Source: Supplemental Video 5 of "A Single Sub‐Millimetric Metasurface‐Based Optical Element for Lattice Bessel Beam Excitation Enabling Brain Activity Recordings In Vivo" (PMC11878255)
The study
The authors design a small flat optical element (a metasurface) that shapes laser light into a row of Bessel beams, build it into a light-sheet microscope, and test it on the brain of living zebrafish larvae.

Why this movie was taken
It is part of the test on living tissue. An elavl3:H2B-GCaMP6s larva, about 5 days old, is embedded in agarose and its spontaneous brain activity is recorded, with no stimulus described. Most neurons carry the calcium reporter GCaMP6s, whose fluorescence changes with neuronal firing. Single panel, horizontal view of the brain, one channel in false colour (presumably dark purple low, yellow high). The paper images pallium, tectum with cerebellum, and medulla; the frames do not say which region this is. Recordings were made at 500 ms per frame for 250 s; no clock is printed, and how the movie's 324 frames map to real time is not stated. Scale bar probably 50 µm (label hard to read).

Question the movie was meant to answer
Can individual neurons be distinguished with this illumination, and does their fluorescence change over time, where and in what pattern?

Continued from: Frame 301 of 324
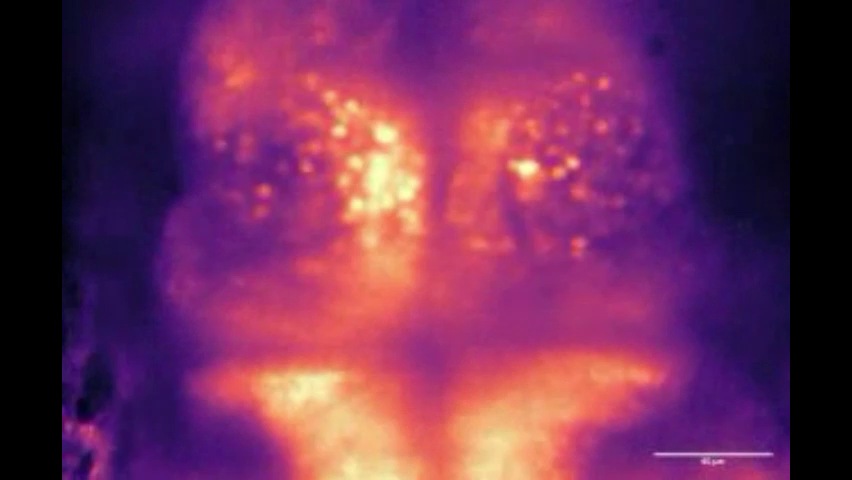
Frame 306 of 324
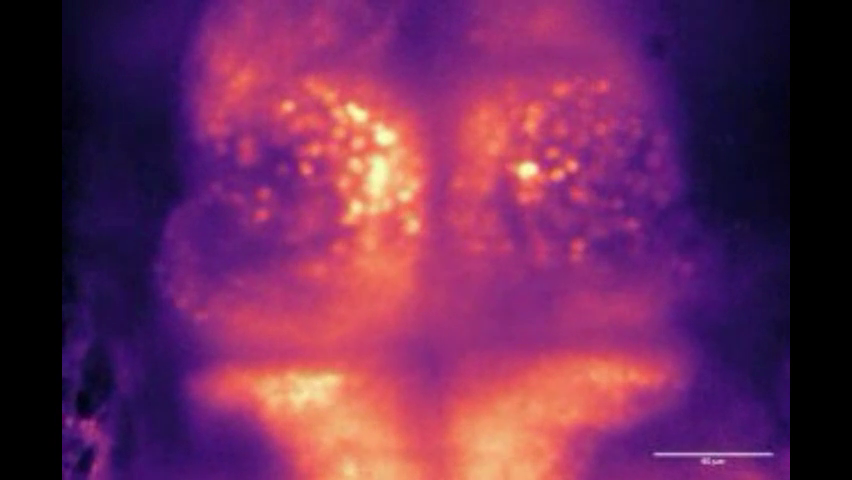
The shared burst is already waning, and its neurons are peaking at different times. Average GCaMP6s signal in the midline cluster falls steadily from frame 303 to 306, and many nuclei at the end nearest the paired region dim; the central ones are at the top of the displayed range, so their decline is partly hidden. This gradual fall, while the nuclei stay sharp, fits calcium being cleared after firing, and so supports a real burst.

Against this decline, a nucleus at the cluster's far end brightens by frames 302 to 303 and stays high, while a more lateral neuron beside the dim zone emerges around frame 303 and grows clearer to frame 306. They may have been recruited late or be firing on separate input.

The strip opposite loses signal by about the same fraction as the cluster, and the paired region does too, as expected if they took part in the same burst. The dominant neuron opposite stays bright through this general decline. It was ordinary until frame 296, so extra reporter cannot explain it; it is probably still firing.

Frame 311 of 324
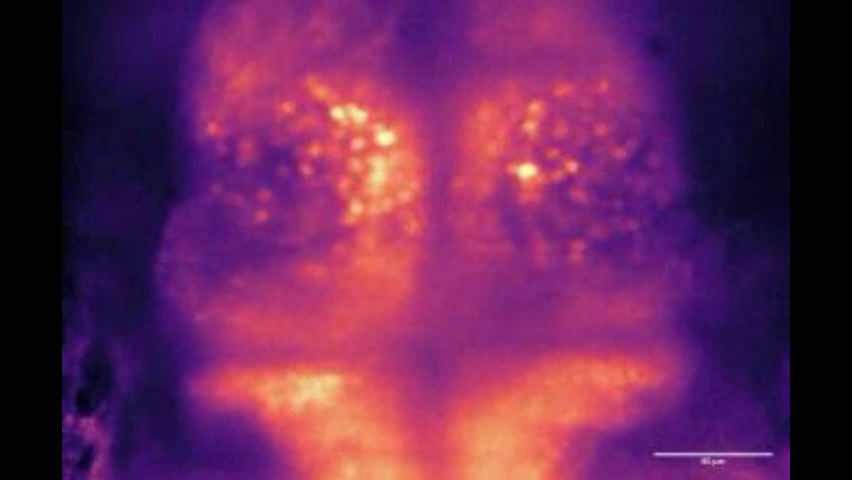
The burst keeps decaying, but the midline cluster's far end is still recruiting neurons, so activity there is outlasting the shared drive. The elongated central group loses GCaMP6s signal throughout; it seems to hold until frame 309 and then fall faster, but its brightest nuclei were at the top of the displayed range, which would flatten the first part of the decline. The cell nearest the paired region fades steadily and is barely distinct by frame 311, as expected if firing has stopped and calcium is being pumped out.

At the far end, a nucleus directly beside an already bright one, on the side toward the dim zone, brightens by frames 307 to 308 and stays high. The pair could be connected or share a late input, though independent firing is equally possible. The lateral neuron that emerged near frame 303 is dimming, so it probably fired only briefly.

Opposite, two neurons far from the paired region brighten modestly from about frame 308, and the dominant cell persists, also at the top of the displayed range. The selective rises amid decline in both hemispheres and the paired region are hard to explain by bleaching or a common focus change.

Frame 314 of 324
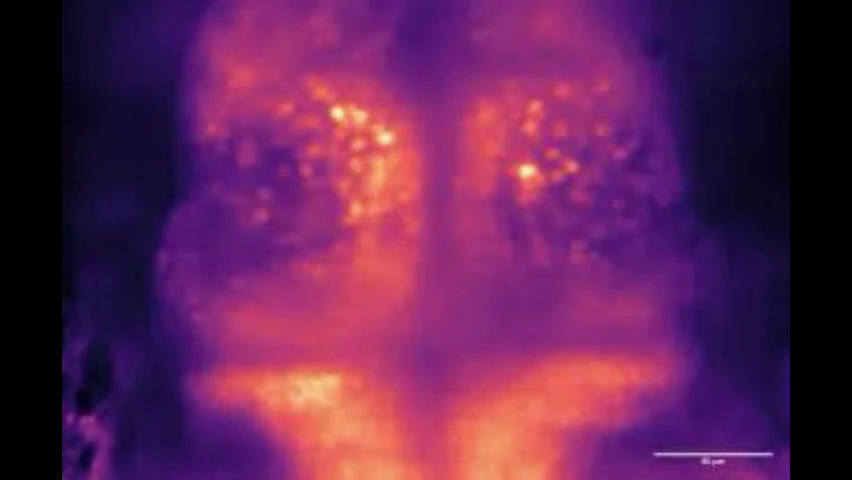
The midline cluster keeps relaxing toward baseline, and no new neuron is clearly recruited in this short interval. The elongated central group loses more GCaMP6s signal and no longer stands out as a bright block, consistent with shared firing having ended and calcium still being cleared. At the far end, the nucleus nearest the dim zone, which joined near frame 308, and the one closest to the midline remain bright against their surroundings. The cell between them, bright since about frame 302, weakens slightly. The latest recruit is therefore still firing or only beginning to clear calcium.

Opposite, the dominant neuron barely changes, which fits sustained firing. The two neurons far from the paired region that rose near frame 308 dim a little. Faint nuclei lose contrast together at frame 313 and partly return at frame 314, so that dip reflects image softening rather than a pause in firing, and the small declines above are only tentative.

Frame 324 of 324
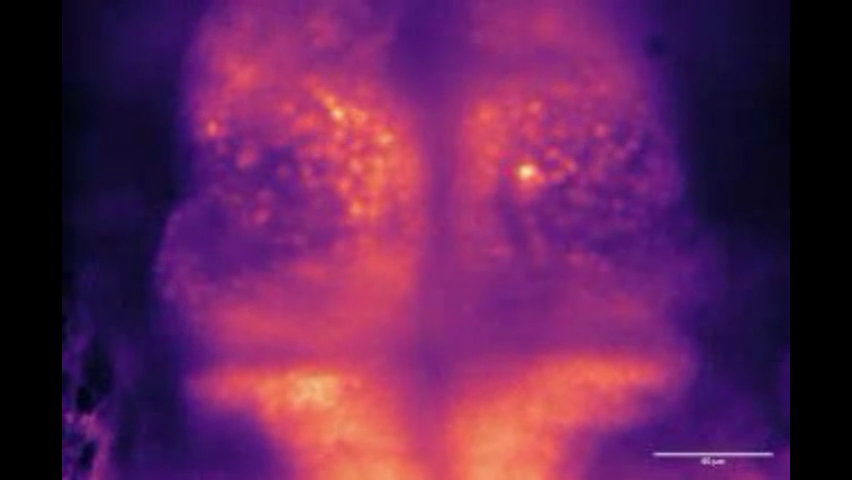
The last active neurons of the midline cluster are now falling silent in turn, ending the third shared burst. Of the three bright far-end nuclei, the middle one, bright since about frame 302, is as strong at frames 316 to 317 as before the softened frames and then loses GCaMP6s signal by frame 321, while the nucleus closest to the midline fades alongside it. The one nearest the dim zone, which joined last near frame 308, also lasts longest, holding to frame 322 and dropping by frame 324. This order suggests that each cell stopped firing at its own time and is clearing calcium. The elongated central group also keeps dimming, leaving a field of moderately bright nuclei, and the paired region is back near its level before the burst.

From frame 323 a nucleus at the lateral edge of this hemisphere brightens, possibly a new transient, although the movie ends before it can be confirmed. Opposite, the dominant neuron stays bright to the end. It rose abruptly from ordinary brightness near frame 296, so a constant surplus of reporter is unlikely, and it has stayed up long after its neighbours cleared their calcium; sustained firing, or poor calcium control in an unhealthy cell, would fit.

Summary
Brain neurons in this living larva fire spontaneously, mostly one or a few at a time, with occasional group bursts. Firing lets calcium into the cell and its nucleus, where GCaMP6s brightens; the signal fades as calcium is cleared. The likely region is the forebrain, but this is unconfirmed.

Early on, a few bright neurons dim while others rise (frames 1–38). Three shared bursts follow: frames 40–60; frames 186–215, with renewed activity from frame 200; and frame 297 onward. Each is densest in a cluster beside the midline of one hemisphere, but scattered neurons opposite, the opposite midline strip and the bright paired region rise and fall with it. Each onset, and the renewed volley, coincides with a brief displacement of the tissue. After each burst, neurons decline at different rates. Between bursts, different single neurons take turns on both sides (frames 62–185 and 225–295), largely on their own schedules. The third burst fades by frame 324, while one opposite neuron stays bright. Shared input, recurrent excitation or activity accompanying movement could explain the bursts; the movie cannot choose between them.

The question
Partly, leaning to yes. Many neurons can be distinguished as separate round nuclei around the dim zones of both hemispheres (frames 88, 210, 324). They do not separate well in the smooth tissue or the paired bright region, and the cluster's core partly merges at frame 301, where the display also saturates. Fluorescence changes over time: neighbouring nuclei rise and fall in opposite directions (frames 1–13, 213–218), which bleaching or a common focus change cannot easily produce. A slow overall dimming, seen in the paired region, may be bleaching. The pattern is sparse, staggered firing plus recurrent two-sided bursts strongest near one midline side. Displacements (frames 39–44, 186, 199, 297–300) limit the timing of single cells, although regional signal already climbs during the blur. Without another illumination method, the movie cannot show that these beams improve separation.

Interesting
1. The same midline area is the densest part of all three bursts, yet the opposite side joins each time: regional signal there rises about half as much in the first burst, equally at the start of the second, and somewhat less in the third. Recurrence and two-sided participation are fairly certain; a true left–right difference is not, because a tilted larva would expose different depths on each side. Volumetric imaging of several larvae, with cell-by-cell correlations and local silencing, would test this.

2. Every burst onset coincides with tissue displacement, but similar small shifts near frames 18, 131, 156, 173, 235 and 267 bring no rise of the whole cluster. Activity could accompany only some attempted movements. A new plane could add brightness, but the slow decay after refocusing fits calcium better. Confidence is moderate for the coincidence and low for its cause. Recording tail motor-nerve activity in paralysed larvae would remove the motion and show whether bursts still match motor commands.

3. One opposite neuron rises within about two frames at frame 296 and outshines its neighbours to the end, apart from a brief loss of focus. It was also active near frames 173–179 and ordinary in between, so extra reporter is unlikely. It could fire persistently or be failing to clear calcium. Longer recording and electrical recording from that cell would separate these.

